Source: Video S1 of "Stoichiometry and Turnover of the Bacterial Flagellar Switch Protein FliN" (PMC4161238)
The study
The authors use fluorescence microscopy of living Escherichia coli to ask how many copies of FliN, a protein of the switch complex (C ring) in the rotor of the flagellar motor, a motor contains, and whether these copies exchange with free protein in the cell.

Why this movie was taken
It illustrates the tethered-cell preparation used for the measurements. The strain is JPA810: genomic fliN is replaced by cyPet-fliN, cheY is deleted (motors locked in counterclockwise rotation), and the flagellar filament is a sticky type. Filaments were sheared short and cells left to attach to the glass; when a cell is held by one filament, a working motor turns the cell body. The single greyscale channel is CyPet-FliN fluorescence, excited at 440 nm; brighter means more labelled FliN. CyPet bleaches under illumination. Exposure 40 ms; field of view 6 by 6 µm (about 50 nm per pixel). Imaging was generally at 25 Hz, but the frame interval of this file is not stated. No labels or clock.

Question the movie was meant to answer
Where is CyPet-FliN fluorescence found in tethered cells, and how does it behave relative to any movement of the cell body?

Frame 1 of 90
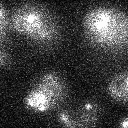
Each E. coli cell here shows CyPet-FliN both as a diffuse haze, probably the free cytoplasmic pool, and as compact clusters, which are probably the C rings of flagellar motors. From other work, FliN sits at the cytoplasmic base of the rotor, in roughly a hundred copies per motor (PMC11087270). Stators anchored in the cell wall, powered by proton flow, push on this ring and turn the filament. CheY-P normally binds the switch complex to reverse rotation; without cheY, these motors can turn only counterclockwise. If one filament is stuck to the glass, its rotor is held and the motor turns the cell body instead. The tethered C ring should then stay near the rotation axis while any other motors orbit it.

In this frame, the upper-left cell and the small lower cell each hold a distinct focus, and the small cell also has a fainter, drawn-out FliN signal about 1.2 µm away. The lower-left cell concentrates signal toward one end, with at least one smaller spot at its edge. The broad, saturated patch in the upper-right cell, about 0.8 by 0.5 µm, is too large for one in-focus motor, roughly 45 nm across and blurred to about 250 nm; it may be several motors, a FliN aggregate or defocused signal. One frame cannot show which cells rotate or which focus is the tether. CyPet has probably barely begun to bleach.

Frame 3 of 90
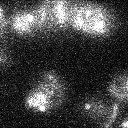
At least one motor is turning its cell, and its C ring marks the axis. The small lower cell keeps its FliN focus fixed while its cytoplasmic pool swings from below the focus to the other side. About 1.3 µm away, a fainter signal is drawn into short arcs, first to one side, then as a broad haze above the focus, then on the opposite side. This is probably a second motor on the same body, orbiting and smearing within each exposure, which suggests a few revolutions per second. Direction remains ambiguous at this sampling.

The upper-left cell probably turns too: its focus moves only about 0.1 µm while the surrounding FliN shifts from side to side. The upper-right body also swings around its bright patch, which now separates into several FliN spots, weakening the single-aggregate reading. By contrast, the lower-left cell and its edge spot stay put, so it is probably held at more than one point or its motor is not turning.

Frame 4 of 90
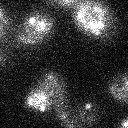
The motor of the small lower cell is still turning its body about a fixed C ring. Its FliN focus moves less than a pixel, while the fainter signal jumps from one side to the other, still about 1.3 µm away, and the cytoplasmic haze follows. That constant radius strengthens the reading of a second motor, or at least a cluster, carried rigidly by the body. The jump could be a short turn one way or a longer turn the other, so speed and direction remain unresolved.

The upper-left cell gives better evidence of rotation. Its focus shifts only about 0.15 µm, while the brightest FliN beside it passes to the opposite flank, roughly 0.5 µm away both times. That focus is probably the tethered motor, wobbling slightly on its filament.

The upper-right cell keeps its brightest patch near the same place as its outlying signal rearranges, so a pivot there remains likely. The lower-left cell still does not turn, making drift of the whole field an unlikely explanation.

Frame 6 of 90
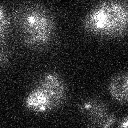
The upper-right cell now shows its pivot: a compact CyPet-FliN focus, probably the tethered C ring, sits at nearly the same spot while its body swings from mainly upper left of the focus to above it, then to the right. The larger patch shifts with the body, so the earlier idea that the patch itself marks the pivot needs narrowing to this focus.

The small lower cell's motor keeps driving it. Its focus stays within about a pixel, while the outlying FliN signal passes to the upper right as a tangential streak, then to the lower right, still 1.2–1.4 µm away. Those steps are unequal in either direction, so rotation may be uneven; the unknown frame interval leaves speed and direction unresolved.

In the upper-left cell, the focus holds within about 0.1 µm while its neighbouring FliN cluster moves below, then becomes diffuse, probably smeared or carried out of focus. The lower-left cell and its edge spot remain stationary.

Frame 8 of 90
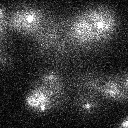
The upper-right motor carries its cell body around most of a half-turn in two frames, while its putative tethered C ring stays within about a pixel. The cytoplasmic FliN swings from the right of the focus, to below, then to the left. Together with the earlier upper-left, above and right positions, this makes roughly one clockwise circuit in the image. That fits motors locked in one direction, but larger turns the other way could give the same positions, and the viewing side is not stated. The larger patch leaves the pivot's side, exposing a compact focus, which supports the narrowed reading.

The small lower cell's outlying FliN moves from lower right to lower left, then probably to upper right, about 1.2–1.3 µm from its fixed focus; the last position overlaps a neighbour's haze. In the upper-left cell, the FliN cluster reappears about 0.5 µm away, then is no longer distinct as the focus brightens, perhaps because they overlap. The lower-left cell still does not turn.

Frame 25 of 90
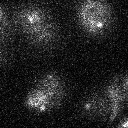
The three tethered motors are still turning their cells, and each putative tethered C ring remains near the axis. The upper-right cell's FliN focus stays within a pixel while its body passes from upper left to above, right, below and left, then back to upper left. This ordered clockwise circuit in the image takes about seven frames, making larger backward jumps less likely. It is the sense expected from a counterclockwise-locked motor seen through the glass, provided the image is not mirrored.

The small lower cell's motor seems faster: its outlying FliN, still about 1.3 µm out, streaks into arcs and fits roughly 0.4 clockwise turn per frame, though aliasing remains possible. The upper-left cell's cluster keeps changing sides of its focus.

CyPet-FliN dims in foci and cytoplasm alike, including in the stationary lower-left cell, so bleaching explains this better than motion blur or motor disassembly. The foci's persistence cannot tell whether FliN exchanges, since the free pool bleaches too.

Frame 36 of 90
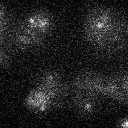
The upper-right motor still turns its cell clockwise in the image, but unevenly. The body lies left of its nearly fixed FliN focus for about four frames, where it looks longest and overlaps the upper-left cell's haze, then sweeps over the top and round to the lower right in about as many. The motor probably meets extra drag there, from its neighbour or from the body lying closer to the glass. From other work, torque is nearly constant at high load, so uneven drag alone could produce such pauses.

The small lower cell's outlying FliN repeats upper right, lower right, then left, about one clockwise turn per three frames, slightly slower than I estimated earlier; a faster opposite turn could alias to the same sequence. The upper-left cell's cluster keeps changing sides of its focus.

The lower-left cell stays immobile while its edge spot and cytoplasm dim further, consistent with bleaching. The pivots' C rings remain visible, so rotation does not detectably disperse them.

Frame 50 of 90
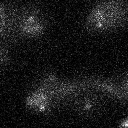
The three motors keep turning their cells, with no sustained reversal visible, as expected of a strain without CheY-P, but the upper-right motor does so unevenly. Its first clockwise circuit here takes about nine frames, because the body again lies stretched toward the upper-left cell for about four of them; the next takes about seven, with only a brief pass on that side. As the body dwells there, the upper-left cell also slows, from its usual 0.4 turn per frame to about 0.25. If both turn clockwise, their facing sides move in opposite directions, so contact or close fluid drag between the two bodies probably brakes both.

The small lower cell still turns about once per three frames. Its outlying FliN now smears into a long arc above the tether, spanning roughly a third of a turn, although a neighbour's haze overlaps one end. If the 40 ms exposure nearly fills the frame interval, as at 25 Hz, that smear matches a clockwise motor at about 9 turns per second and disfavours the faster opposite turn.

CyPet-FliN dims further in the tethered and immobile cells, consistent with continued bleaching. The pivots stay put, so each tethered C ring remains at its axis while the rest of the cell's FliN orbits it.

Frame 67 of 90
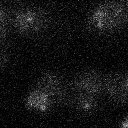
The motors still drive their tethered cells in one sense, with no sustained reversal visible, and the small lower cell gives the clearest direction yet. Its outlying FliN sweeps above, right, below, lower left and back above the fixed focus in about four frames, slightly slower than its usual three. With near quarter-turn steps, clockwise rotation in the image is the simplest reading. The slowing may be extra drag or the loss of a stator unit.

The upper-right motor makes one slow circuit, about ten frames, and then a quick one of about seven. In the slow one its body stalls for about three frames, stretched toward the upper-left cell, and even tilts back about 20 degrees, too little to call a reversal. During that stall the upper-left cell nearly stops for one frame and turns at half its usual rate in the next; then both move on. That coincidence strengthens drag between the neighbours as the cause, although actual contact is not resolved. In the quick circuit the upper-right body passes that side briefly.

The immobile lower-left cell and its edge spot stay put. CyPet dims by roughly a quarter in that body and in the small cell's pivot, as continued bleaching would do, yet the pivot foci persist, so the C rings show no visible disassembly under load.

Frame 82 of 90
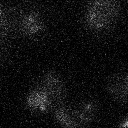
The tethered motors keep turning their cells in one sense, but the small lower cell has slowed. Its outlying FliN steps clockwise in the image through right, lower right, lower left, upper left and upper right, needing four to five frames per turn where it once took about three. Many steps are now well under half a turn, and the streak drawn in each exposure has shortened with them. A faster turn the other way should draw longer streaks, so clockwise rotation is now well supported. Loss of a stator unit, lasting glass contact or a fall in this cell's own proton-motive force (perhaps from the 440 nm light) are all possible; at high load, motor speed is proportional to proton-motive force (PMC8076557). The cell still hurries past the left side and lags on the right, so load probably varies within each turn.

The upper-right body takes about seven and then nearly nine frames per turn, within its earlier range, crossing below quickly and lingering from left to top. The upper-left cell still turns about once per 2.6 frames, as it did around frame 30. This gives no support for an energy loss shared by all three. Pivot foci stay at their axes, the lower-left cell remains immobile, and further CyPet dimming is slight.

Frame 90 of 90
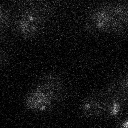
The small lower cell's motor is now at its slowest, still turning clockwise in the image. Its outlying FliN goes from right through lower right, lower left, left and upper right back to right in five frames, about 1.3 µm from a fixed C ring. Each turn drags on the right, where the signal is a short, bright tangential streak, and hurries past the left. The upper-right cell makes its last circuit in about seven frames, and the upper-left cell keeps turning about once per 2.5 frames, so neither shares the slowing. A shared energy loss is therefore less likely; stator loss or extra drag in the small cell fits better, although damage confined to that cell, including by light, is not excluded.

The lower-left cell stays immobile. Overall, CyPet-FliN lies in a diffuse pool and in compact foci. The putative tethered C rings stay at their axes as the bodies turn, marking working motors for measurement. FliN exchange remains untested here.

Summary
Each flagellar motor turns as stators in the cell wall, driven by proton flow (known from other work), push on a rotor whose base is the FliN-containing C ring. When the filament is held on the glass, the motor turns the cell body. Here three cells rotate from the early frames to frame 90, each about a nearly fixed CyPet-FliN focus, while the lower-left cell never turns. The upper-right body makes about twelve turns, all clockwise in the image without sustained reversal, as expected without CheY. Its turns average 7.6 frames but range from about 6 to 10, with no clear lasting slowdown. The small lower cell slows from about three frames per turn (frames 1–50) to five (frames 82–90), and its streaks shorten as it slows, which supports clockwise rotation over a faster opposite turn. The upper-left cell turns fastest, about once per 2.3 frames at first and 2.6 later, if it too is clockwise. CyPet dimmed in turning and immobile cells alike, as bleaching predicts; stuck cells in Video S3 fade too. The frame interval is unstated, so absolute speeds are not fixed.

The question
The movie answers this clearly for location, and largely for behaviour. CyPet-FliN occupies a diffuse, probably cytoplasmic pool and compact foci, probably C rings. In each turning cell one focus usually stays within 0.04–0.08 µm of its mean position (a spot in the immobile cell: 0.03 µm) while the body and other FliN circle it. The small lower cell shows this best, with outlying FliN about 1.3 µm away in frames 1, 6, 25, 67 and 90. Frames 6 and 9 show the upper-right body on opposite sides of its pivot. The upper-left focus wobbles in step with its body, as a slightly off-axis tether would. Identifying pivots as tethered motors is an inference, since filaments are invisible, and some compact foci in stuck cells of this strain wander (Video S3), so not every focus need be a working motor. The movie cannot establish copy number or exchange.

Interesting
1. The small lower cell slows by about 40% while the upper-right and upper-left cells hold their pace over the same frames. Stator loss, extra drag or damage confined to that cell could explain it; an energy loss shared by all three is less likely. The slowing is sure, its cause unsure. Faster imaging could look for stepwise speed drops, with labelled MotB counting stators and varied 440 nm doses testing light damage.

2. The upper-right body varies its passage beside the upper-left cell: brief near frames 9, 23 and 47, longer near frames 16, 31, 39 and 55. In most of the long passes, though not near frame 16, the upper-left cell slows too, most strikingly at frames 53–55, while the small lower cell does not. Contact or fluid drag between the two bodies probably brakes both; the coincidence is fairly sure, contact is a guess. High-speed tracking of both cells, with isolated cells as controls, would test this.

3. On the right of its orbit, the small cell's outlying FliN is about as bright as its pivot early on, but often brighter late (frames 80 and 90). Less smearing as the cell slows probably contributes, as could tilt or focus; it may also hold several motors or a FliN cluster. Confidence is low. Stopping rotation, then imaging in three dimensions with a second motor label such as FliM, would distinguish these.

